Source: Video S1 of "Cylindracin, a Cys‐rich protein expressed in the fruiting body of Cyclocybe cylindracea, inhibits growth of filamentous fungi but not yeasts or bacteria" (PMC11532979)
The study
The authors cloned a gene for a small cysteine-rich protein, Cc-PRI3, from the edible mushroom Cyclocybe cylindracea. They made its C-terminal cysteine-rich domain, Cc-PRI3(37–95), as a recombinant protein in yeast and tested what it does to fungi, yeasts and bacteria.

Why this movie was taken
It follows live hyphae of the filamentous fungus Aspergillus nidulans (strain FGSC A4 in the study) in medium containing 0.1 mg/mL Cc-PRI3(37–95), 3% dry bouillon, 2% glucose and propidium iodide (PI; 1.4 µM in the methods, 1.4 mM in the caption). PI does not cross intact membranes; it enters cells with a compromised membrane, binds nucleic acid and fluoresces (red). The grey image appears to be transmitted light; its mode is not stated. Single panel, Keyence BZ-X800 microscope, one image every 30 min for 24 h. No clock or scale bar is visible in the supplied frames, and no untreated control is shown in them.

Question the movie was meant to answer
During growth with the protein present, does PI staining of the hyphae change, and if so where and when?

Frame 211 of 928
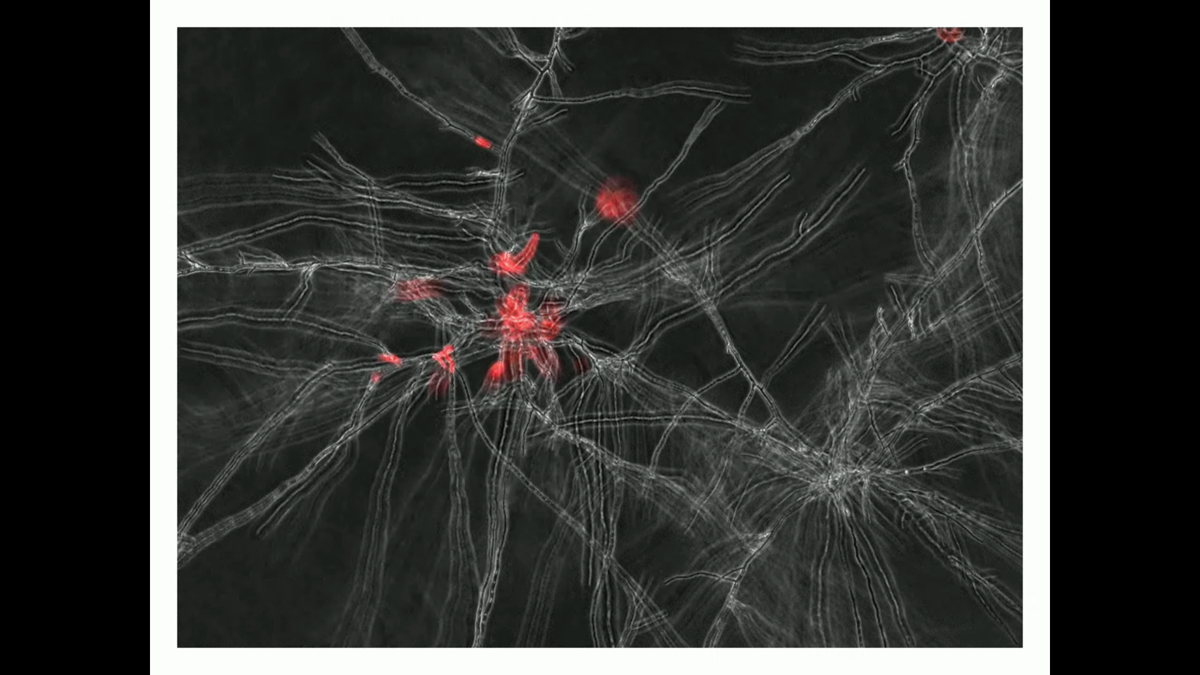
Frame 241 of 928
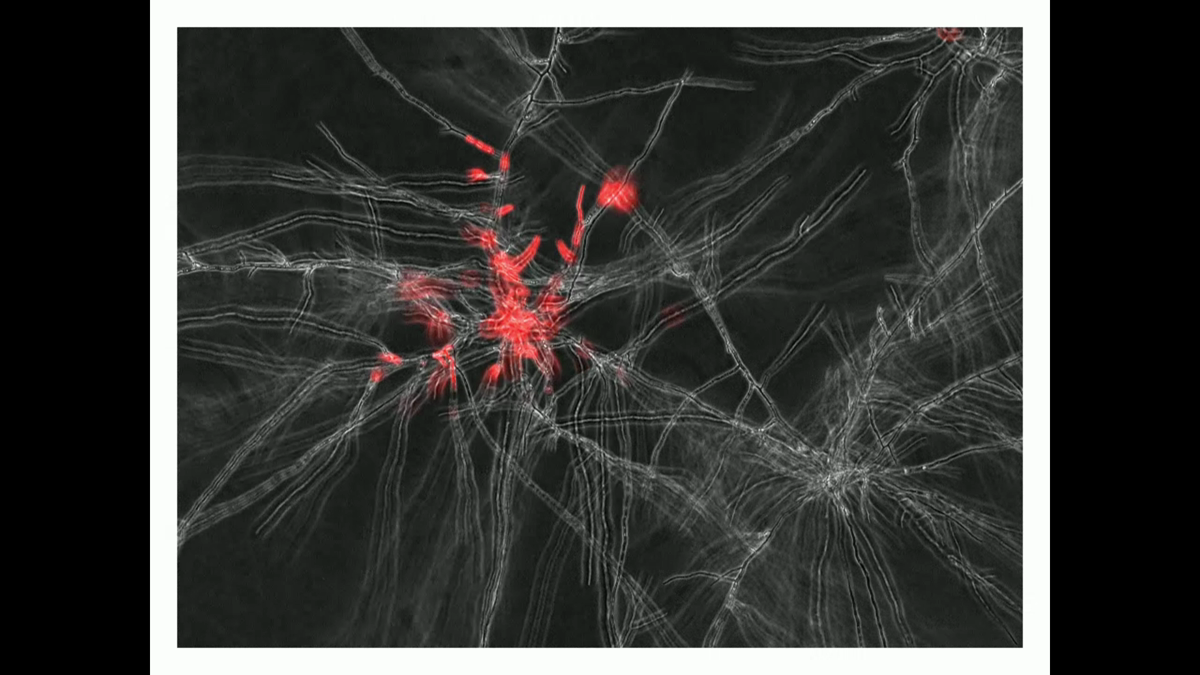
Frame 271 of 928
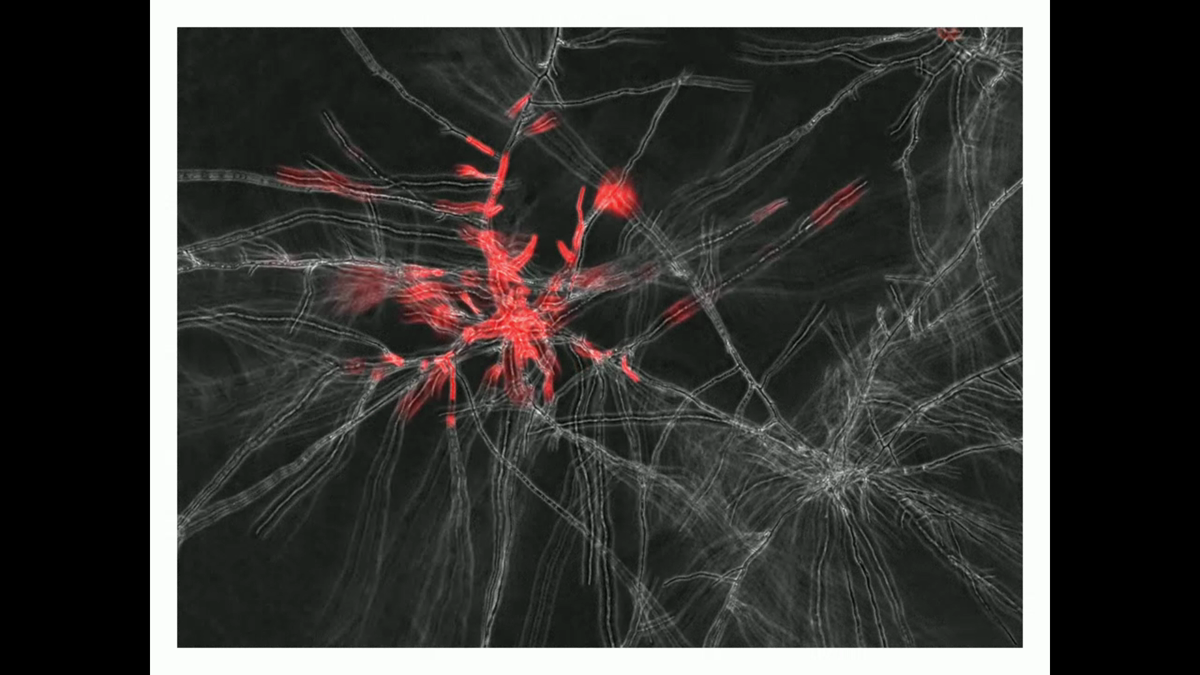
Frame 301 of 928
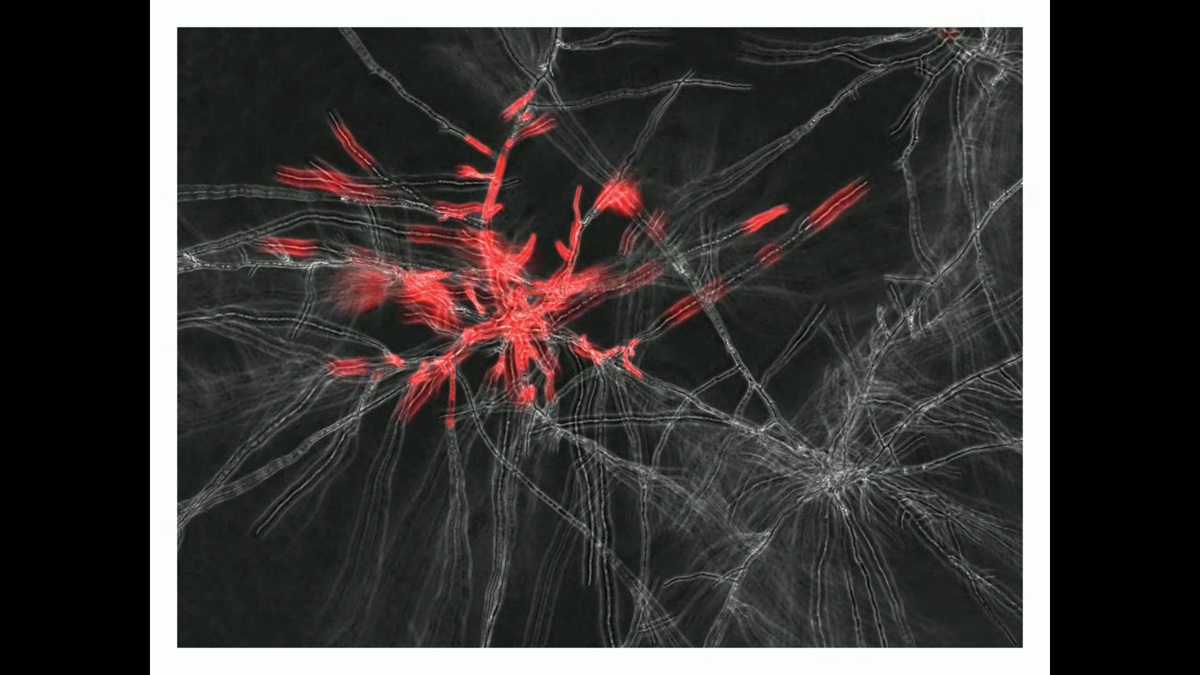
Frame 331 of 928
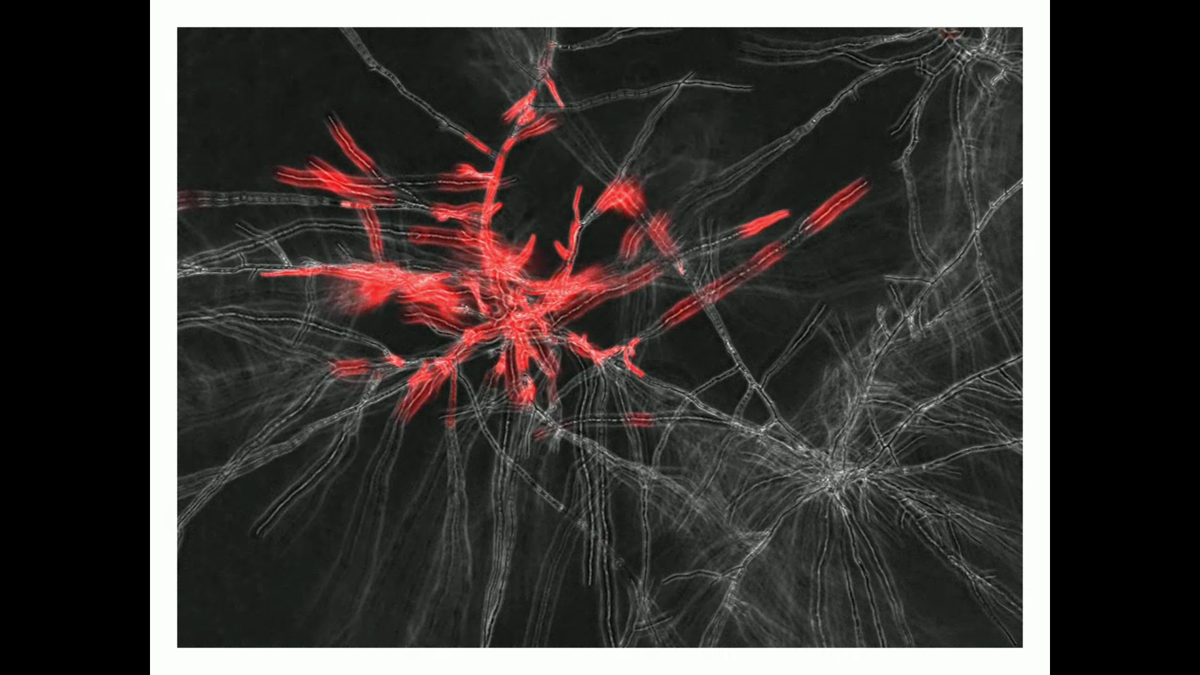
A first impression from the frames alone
Membrane failure divides one mycelium into a failing sector and a spared sector, so position may matter as much as colony identity. Seen: around the PI peak (about frames 451-541) the upper trunk, the outer parallel hyphae and the hyphae toward the upper-right colony are heavily stained. Most long hyphae fanning below the same core stay dark to the end; only a few arms and segments there stain. The lower-right colony lies beyond this dark side. Inference: the contrast earlier described as between colonies may partly be a spatial or lineage boundary that cuts through the left-hand colony. Possible causes are a local gradient of protein, oxygen or pH, depth or contact with the dish, or cytoplasmically linked lineages that share a physiological state. A simple age or colony-wide susceptibility model does not predict a spared half. Fast loss of PI between images could hide some failures, but probably not a whole sector.

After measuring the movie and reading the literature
Part of a failing mycelium stays unstained
In one fungal colony exposed to an antifungal mushroom protein, a dye marking membrane failure entered the dense centre and nearly all hyphae above and to the left, while the outer parts of a narrow fan of hyphae at the lower left stayed almost unstained, although the one tip checked there was not growing either.

The tests that would separate the proposed causes cannot be run: there is one colony, no replicate or untreated movie, no z-stack, no labelled protein, no viability dye, and no pedigree traceable through the core.

A count also goes against the first reader's wording. Counting hypha groups on rings around the left-hand core, the lower side is not uniformly dark: at 215 px the lower-right sector stains in 6 of 9 groups, falling to 2 of 7 at 250 px. What stays dark is narrower, the outer lower-left fan: 0 of 5 groups at 215 and 250 px, against 19 of 21 and 19 of 26 above and to the left. Pixel coverage agrees: 0.20 in the fan, 0.38 at lower right, 0.74-0.88 in the upper sectors. So an asymmetry is real, but it is a narrow sector, not a half.

The boundary does not pass through the core. The core stains in every direction, and at 110 and 150 px the fan itself stains in 5 of 6 groups. First staining comes later with distance on both sides. In one hypha followed by eye, a red base ends abruptly and the hypha continues dark. My reading is that failure enters the fan from the core and is held or delayed along it, perhaps at septa. That mechanism is untested. Against a single outward wave, some upper-right hyphae stain near their tips first. Against true sparing, new fan staining rises in the last images, and a tip on the right stains only by image 30.

Artefacts are unlikely to be the whole cause. Detected lower events last a median of four images, starting contrast is similar, and blurred PI is visible elsewhere. A display floor could hide weak staining.

Unstained does not mean healthy. None of seven free tips examined visibly extended while visible; five later stained and two did not. Only one lay in the fan, and tips that grew out of view would be missed.

The claim about position is partly supported: one susceptibility for the whole colony does not describe the data, but position, branch connection, local environment and chance among few connected branches remain open. A plain gradient is disfavoured by the mostly unstained upper-right field.

The source paper already reports a mosaic of failing and viable cells along a hypha and a lag between cells in this movie. Unequal stress survival and septal protection are known in Aspergillus. What remains new is a spatial description in one colony. Next: the replicates, an untreated movie, and CFDA with PI.

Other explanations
1. Local external position effect (protein, oxygen, pH, depth, dish contact), about 25%. For: the unstained outer hyphae are contiguous. Against a plain gradient across the field: the core below centre fails as early as above; the upper-right field is also low (0.11); lower-right groups stain 6 of 9 at 215 px. A patchy local effect is not excluded.

2. Lineage or inherited physiological state of branches, about 15%. Known in Aspergillus, but 0 pedigrees could be traced here.

3. Simple chance clustering of cell-by-cell failure in few branches, about 10%. Only 5 fan groups, sharing bases, in one colony.

4. Focus or display floor hides PI, about 5%. Starting contrast similar (fan 13-16, upper 11-23 beyond 130 px); out-of-focus PI elsewhere is visible as broad discs; the same threshold detects lower hyphae. Against full exclusion: fan red-minus-grey is flat to image 15, as a display cut-off would also give.

5. PI lost between images, under 5%: lower outer pixels that stain stay red a median of 4 images (upper 7), 12% for one image or less. This is measured only on detected events.

6. Dark hyphae belong to another mycelium, about 5% for the fan; higher at lower right, where two colonies overlap.

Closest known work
PMC11532979 (opened): nearest. Same movie and the same cell-by-cell mosaic with lag. New here is only the spatial description: inner fan stained, outer fan not (0 of 5 groups at 215 and 250 px), against 19 of 21 and 19 of 26 above and left.

PMC6972715 (opened, passages): Aspergillus hyphal subpopulations kept apart by Woronin bodies differ in heat resistance. Same: unequal stress response between hyphae of one colony. Differs: heat, other species, no contiguous sector.

PMC8809332 (opened, passages): A. nidulans septa are needed to survive cell-wall stress. Same species, a candidate mechanism; no PI map in the passages read.

PMC12884456 (opened, passages): heterogeneous apical and subapical lysis in A. fumigatus under caspofungin; small hyphae, no colony sector.

PMC7218287 (opened, passages): heterogeneous germling lysis under caspofungin; not a mature mycelium.

PMC3197501 (opened, passages): cysteine-rich antifungal protein on A. niger germlings, no PI entry at 10 min.

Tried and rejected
- Spared half: rejected by counts; lower right stains 6 of 9 at 215 px.
- Straight cut through the core: rejected; rings at 110 px are equal (0.81 vs 0.81).
- Plain vertical gradient over the field: not supported; upper-right field 0.11.
- Fast PI loss as full cause: not supported by dwell times.
- Growth as the difference between sectors: not supported; 7 of 7 visible tips did not visibly extend, 5 stained and 2 not. My earlier stress on one dark tip was too selective.
- Patch correlation of a stained upper tip fell by image 2, but the pictures show the tip in place, so that correlation reflects small shifts and is not a growth test.
- Grey texture as a sign of life: uninformative (0.78 dark vs 0.81 stained then faded).
- Some automatic traces drifted and were not used; the first permutation test failed on empty sectors and was redone.
- Cannot be run here: z-stacks, labelled protein, viability dye, untreated movie, replicates, chamber rotation, pedigree tracing.

